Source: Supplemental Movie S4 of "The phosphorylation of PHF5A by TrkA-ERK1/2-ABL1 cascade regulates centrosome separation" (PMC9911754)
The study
The authors examine the protein PHF5A, its phosphorylation at tyrosine 36, and the kinases TrkA and ABL1, and test what they do at the centrosome, on microtubules and in the behaviour of cultured cells, including a human Shh-type medulloblastoma line, Daoy.

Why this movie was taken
It belongs to a set of four live recordings (S1 to S4) of medulloblastoma cells, cited for treatment with low-dose dasatinib (ABL1 inhibitor) or taletrectinib (TrkA inhibitor). The cells are most likely Daoy stably expressing EGFP-CETN2 (green; tagged centrin-2, a centrosome marker). Single panel, one colour. The caption gives no condition, so it is unsure whether these cells are untreated or received one of the inhibitors. The methods state one image every 10 min for 24 h for the migration assay, but a figure legend says every 5 min; the interval for this file is not confirmed. No clock or scale bar is visible in the first and last frames.

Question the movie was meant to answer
How do the cells move, and do they divide, during the recording under this condition?

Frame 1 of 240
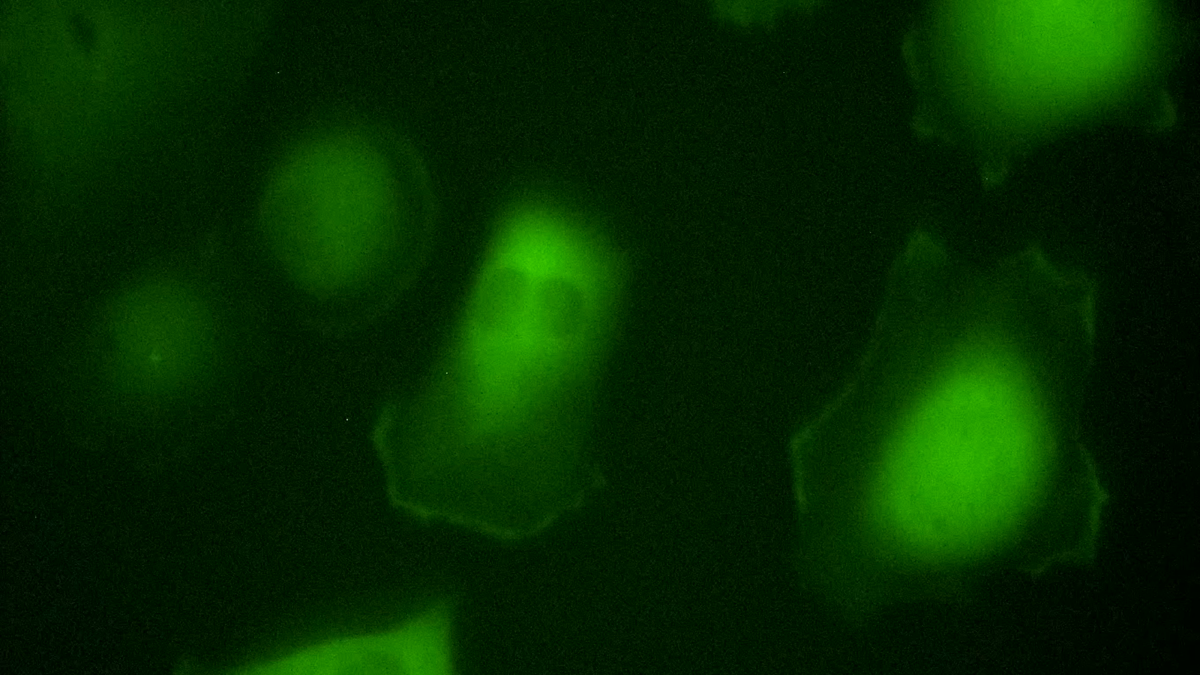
These are sparsely plated, probably Daoy medulloblastoma cells, each free to crawl and enter division. A crawling cell normally polymerises actin to push out a thin lamellipodium, grips the substrate through adhesions and pulls its rear along by actomyosin contraction. Microtubules from the centrosome help to keep this front-rear axis stable, and the duplicated centrosomes later organise the spindle poles. The study asks how TrkA and ABL1, acting through PHF5A phosphorylation, affect this machinery. Because ABL1 also regulates actin, an inhibitor could change motility without going through the centrosome, and this movie's treatment is unknown.

At the start, the cells are attached and at least one is polarised: the central cell extends a broad lamella with a ruffled rim from one end, while its thick body narrows at the other. Its neighbour, the well-spread cell, ruffles at several corners and has not settled on one front. EGFP-centrin-2 is mostly a diffuse pool that brightens where cells are thick; only a faint cell shows a dot that is probably a centrosome. Two dim round areas in the central cell could be paired nuclei or vacuoles. No cell shows a clear division figure, and a single frame cannot show movement.

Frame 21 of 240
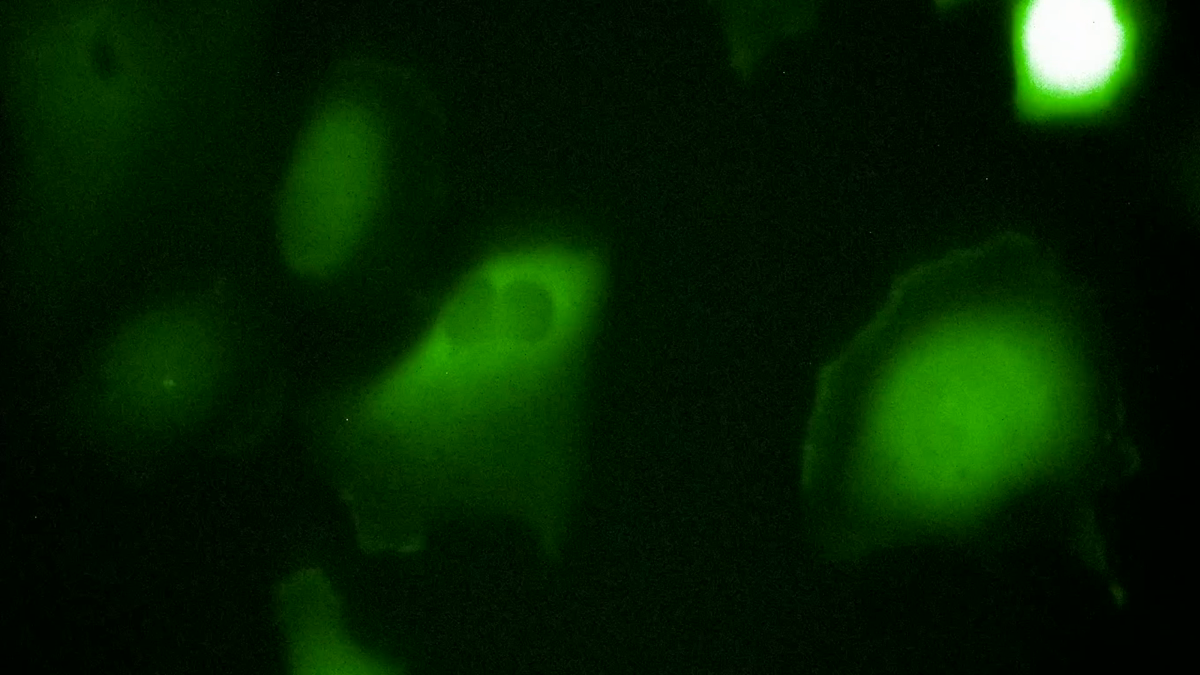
The cells are remodelling their edges faster than they travel, and one may be entering mitosis. The cell at the upper-right border first ruffled, then drew its lamella into narrow extensions. It rounded up and brightened to saturation over the last several frames. Rounding would stack its diffuse EGFP-centrin-2 into a thicker column, as expected when mitotic cells weaken their adhesions and stiffen their cortex. Detachment or death is also possible, and no spindle poles or daughters are visible yet.

Its well-spread neighbour sent out a thin process with a widened tip and withdrew it. It then built a continuous ruffled lamella toward the central cell, with a trailing fibre opposite, so Rac-driven actin assembly has probably gathered at one front; its body moved little. The central cell's once-smooth front has spread and split into two corners, suggesting uneven adhesion or competing protrusions. Its paired round regions persist, still unidentified. The faint cell keeps its dot, supporting a centrosome.

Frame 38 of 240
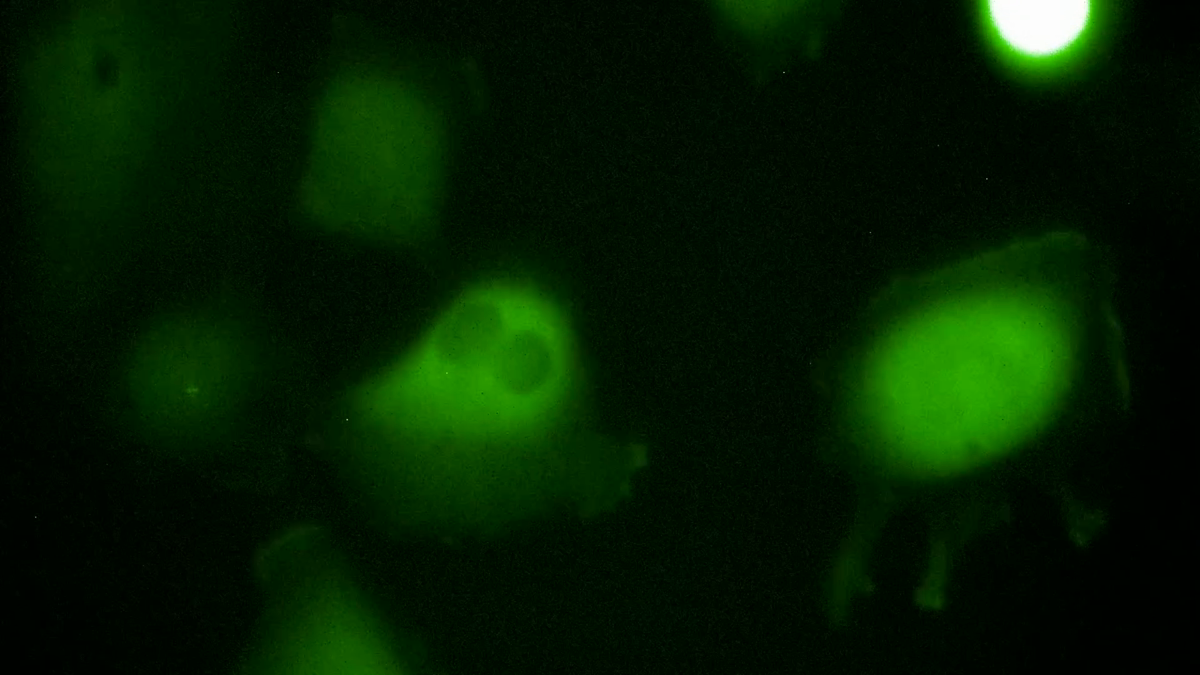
The cells keep switching fronts, so vigorous protrusion yields little travel. The well-spread cell's lamella facing the central cell proved temporary, so my earlier single-front reading was too strong. The cell shifted its protrusion to its lower side, built a broad ruffled sheet there, then lost it within a few frames, leaving stalks with widened tips, while a new ruffled edge grew opposite. Rac activity probably relocates faster than adhesions and microtubules can stabilise one axis; the stalks suggest adhesions outlasted the retracting sheet.

The oval cell extended a taper to the central cell's rear and withdrew it, perhaps after contact. The central cell pulled in its rear corners, and its paired regions turned together. They are smooth, equal in size and only mildly dimmer than the cytoplasm. In companion recordings from this study, other cells show single round regions with the same look, so these are more likely twin nuclei than vacuoles. The faint cell's dot moved with its body, as a centrosome should.

The saturated cell lost its last corners and stayed round without visible division, roughly 70–140 minutes since frame 21 at the possible intervals. Slow mitosis, arrest or detachment all fit.

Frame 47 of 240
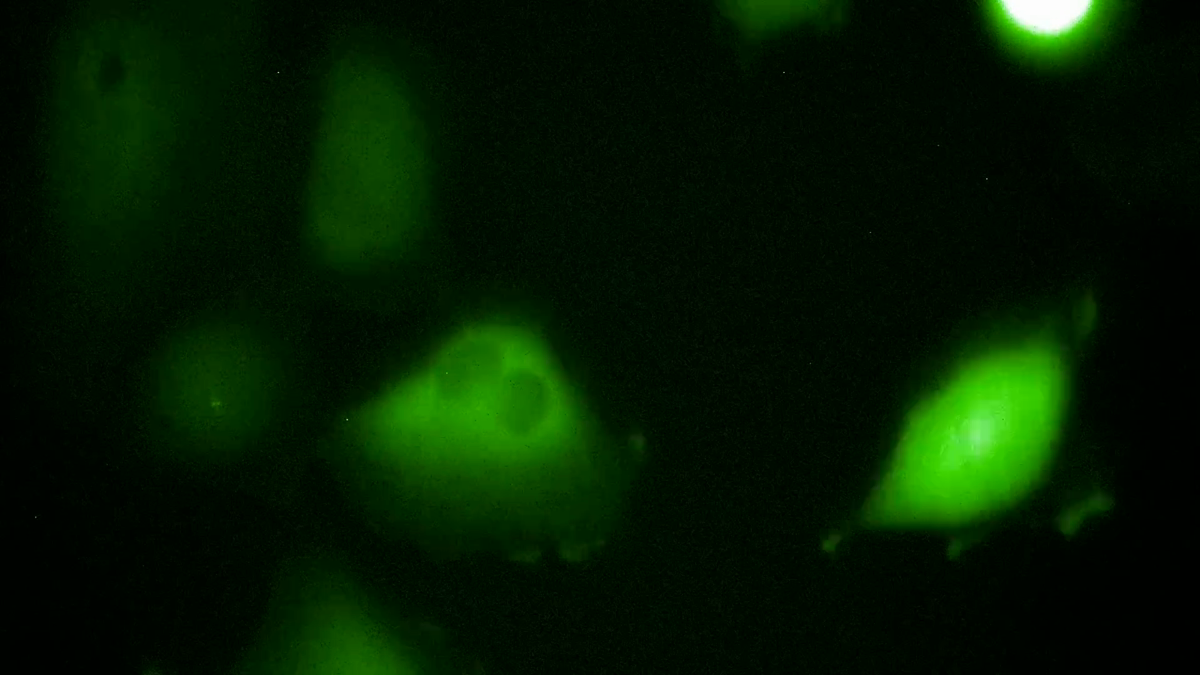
The well-spread cell abruptly loses its spread form, probably as actomyosin contraction overcomes its adhesions. Its ruffled sheet first moved to the side facing the central cell and broke into many small corners around the body. Within the last two frames, roughly 10–20 minutes, the sheet disappeared and the body contracted into a thick, bright spindle, leaving small tips that probably mark residual adhesions. The brightening is expected when diffuse EGFP-centrin-2 is stacked deeper, and it need not mean more protein. The saturated cell also drew in before rounding, so mitotic entry is possible, but a contractile collapse or early detachment fits equally well.

The central cell does translocate: its paired regions moved more than half of one region's width toward the lamella as its rear briefly sharpened, then rounded off, consistent with rear retraction. The lower cell withdrew its ruffled tip.

The saturated cell remains round without visible division, now about 2–4 hours after it first brightened (24 images). In two companion recordings of this study, cells that clearly divide stay round for only 11–14 images, so this rounding is unusually long. Delayed mitosis, arrest and detachment all fit.

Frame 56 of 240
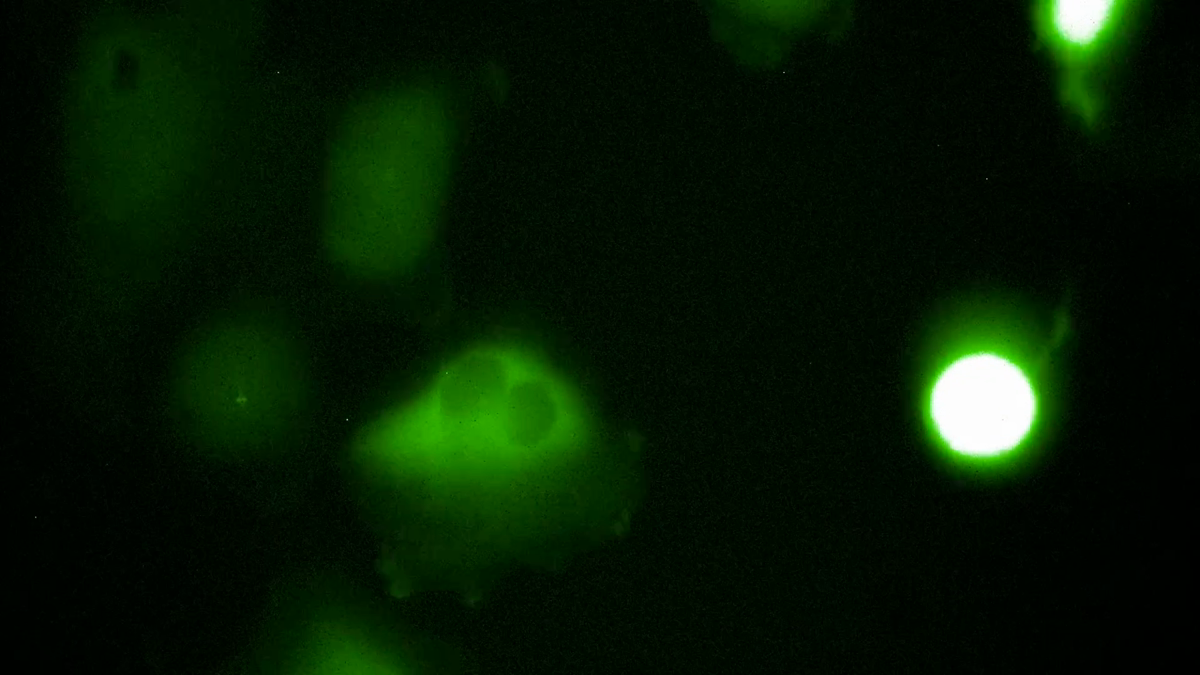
The first rounded cell abruptly breaks its single-body form, the first candidate for division here, though the border hides the outcome. After about 28 images round (roughly 2.3–4.7 hours), its edge elongates at frame 51 and at frame 52 separates into at least three ragged lobes; one image later it is a tapered body again. In the companion recordings, dividing cells turn ragged and lobed in the same abrupt way, probably as the cortex relaxes at mitotic exit. This favours delayed mitosis over simple detachment, and it shows the cell is alive. Whether a furrow formed, failed, or left a sister outside the field cannot be seen; blebbing without mitosis remains possible. My lean toward arrest or detachment was therefore too strong.

The formerly well-spread cell completes rounding. Within about six frames, roughly 25–50 minutes, it drew in its corners and became a smooth sphere, still tethered by one thin retraction fibre. Mitotic rounding combines adhesion loss, cortical tension and osmotic pressure, with retraction fibres keeping a link to the substrate (PMC7423972). Interphase cells losing adhesion can round in much the same way (PMC10165398), so the shape alone does not prove mitosis, and saturation hides any spindle poles.

The central cell pushes its lamella further from its paired regions, which follow only slightly. Its corners reshape repeatedly, suggesting protrusion outpaces body movement.

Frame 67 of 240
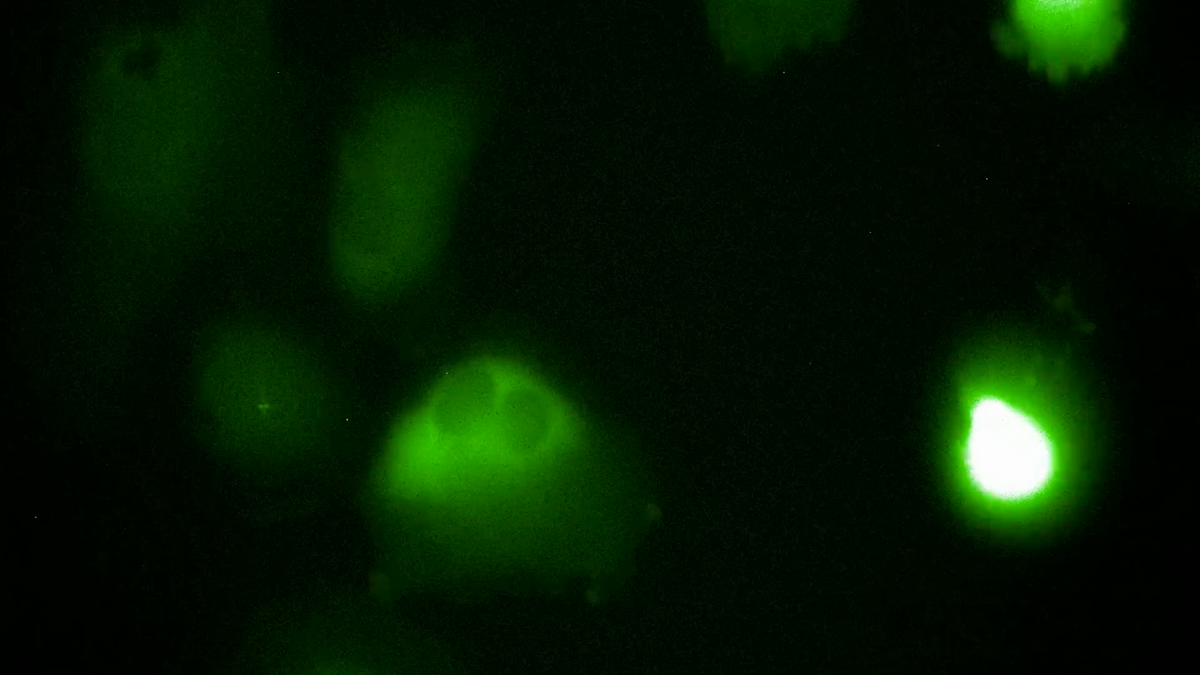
The first rounded cell is spreading again, which confirms that its rounding was reversible. Its single taper gives way within a few frames to a broad, scalloped lamella, and its EGFP-centrin-2 signal falls below saturation as expected when the cytoplasm thins. Actin-driven protrusion and new adhesions have probably resumed. No sister is visible, so completed division and re-spreading without division both remain possible.

The second rounded cell holds its sphere for about five frames, then narrows and becomes pear-shaped over the last four. This could be the start of mitotic exit or cortical contraction; saturation would hide a furrow or spindle poles, and no second daughter appears. Its supposed retraction fibre changes into a branched wisp, so it may instead be a small active protrusion.

The central cell draws in its side corner and forms a more even fan, suggesting better-coordinated protrusion, but its paired regions advance little. The faint cell shifts toward it with its dot, further supporting a centrosome.

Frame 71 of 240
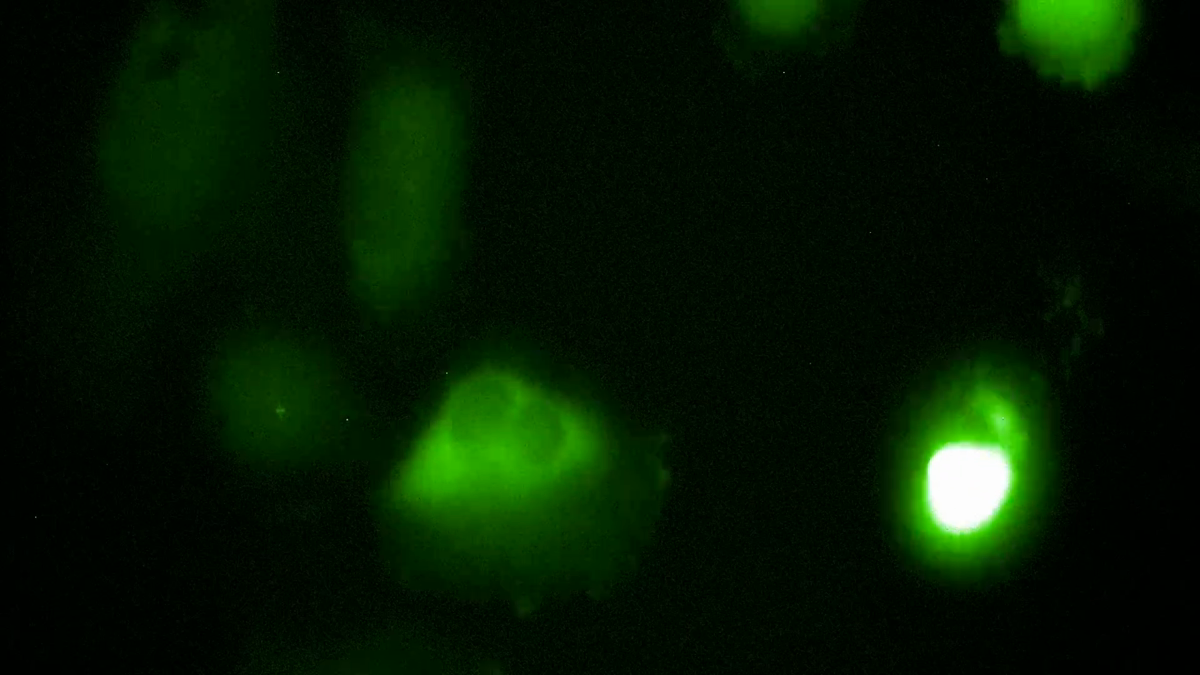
The second rounded cell is now moving its body without spreading. Its pear-shaped end thins into a knobbly tail while the saturated body shifts away from it by over half a body width in 20–40 minutes; the tail then shortens into a clump against the body. A contractile, weakly attached cell dragging and reeling in its rear would do this, although a failed exploratory process is also possible. The narrowing I considered as possible mitotic exit ended in a tail, with no second daughter, so it gives no support for division. The branched wisp stays behind, apparently unconnected, so it may be adhesive residue or a very thin process.

The first rounded cell keeps flattening: its visible part is no longer saturated and its scalloped lamella persists. In the upper-border cell, the thick body moves into view over its thinning lamella. The central cell ruffles at its side and its paired regions shift slightly that way, still modest travel.

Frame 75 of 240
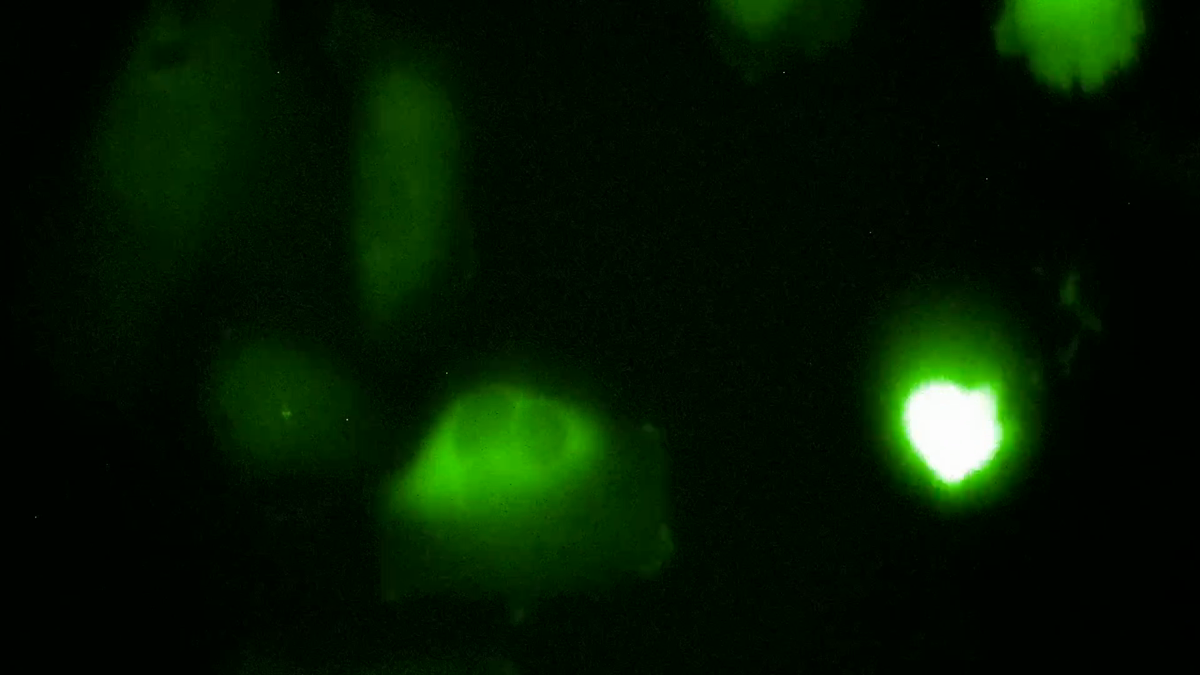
The second rounded cell is deforming its cortex rather than crawling. Within three frames, roughly 15–30 minutes, its saturated body shifts sideways and then back toward the tail clump, which fades or merges into it. This reverses the earlier displacement, so my reading of a cell dragging its rear along no longer holds. A blunt bulge appears on the side away from the clump, and the body then becomes heart-shaped, with a notch and an opposite point. Shifting actomyosin tension and bleb-like bulging in a weakly attached cell would probably do this. The notch could also be an early furrow, but it is one frame old and no daughters are visible; early apoptosis is possible too. The wisp remains behind, still apparently unconnected.

The central cell's lamella squares off between two corners, while its rear edge and paired regions move slightly toward it, a small step of forward travel. The first rounded cell keeps its scalloped lamella, whose lobes deepen, so its spreading continues.

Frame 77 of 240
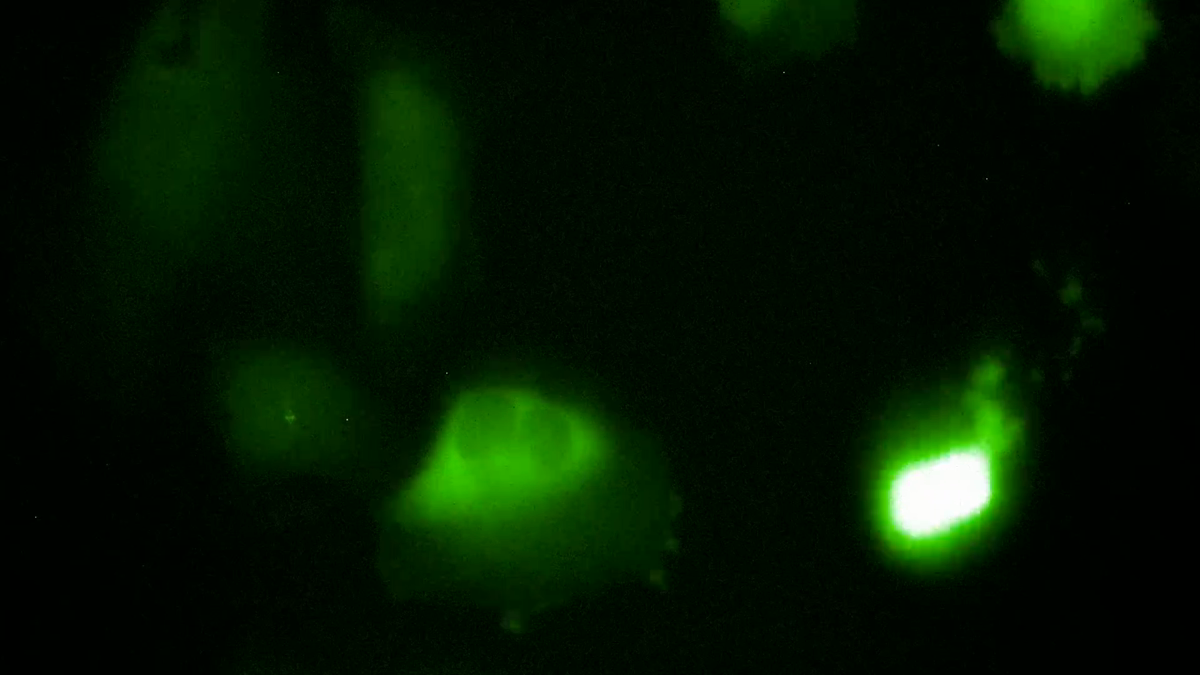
The second rounded cell lurches away from its tail again, so its body is probably rocking about a partly anchored rear. Most of the shift, over half a body width, comes in a single step of 5–10 minutes and then slows, as if cortical tension were released abruptly. The body becomes a compact oblong and a knobbly tail reappears on the side facing the wisp. The tail had therefore not been lost, and I dismissed rear dragging too firmly at frame 75. The notch did not deepen into a furrow and there is still one body, which weakens cytokinesis; saturation could still hide anaphase elongation, and early apoptotic blebbing remains possible. The wisp breaks into separate specks roughly in line with the tail, favouring membrane residue left by a retracting cell.

The central cell pulls in one lamellar corner and rounds its front, leaving small tips that are probably adhesions, while its paired regions barely move. The first rounded cell spreads slightly wider, its deep lobes giving way to a finer ruffled rim.

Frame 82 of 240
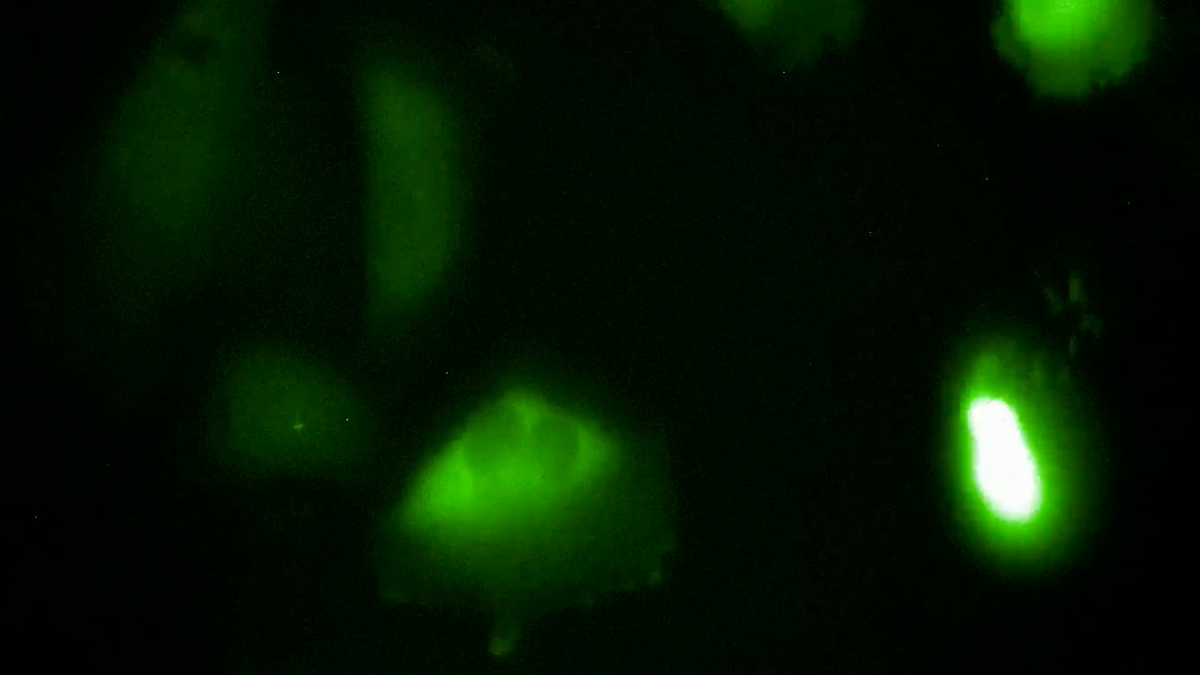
The second rounded cell swings about an anchored rear, which strengthens the rocking interpretation. Its body tapers into the tail, then swings past it within three frames, roughly 15–30 minutes, while the tail's far end stays nearly in place. Residual adhesions there probably resist cortical contraction as the tail shortens into the body. A wider haze midway suggests that the body lifted out of focus, as a poorly attached cell would. The body ends as an elongated rod with a slight waist. A furrow is possible, but the earlier one-sided notch and absence of two bodies favour cortical deformation. The detached specks stay put, consistent with residue.

The central cell's rear draws up to a point and its paired regions edge toward the lamella, fitting slow rear retraction. One front tip lengthens outward into a stalk, so it is probably an active protrusion rather than simply the leftover adhesion I suggested. The faint cell's dot creeps toward the central cell.

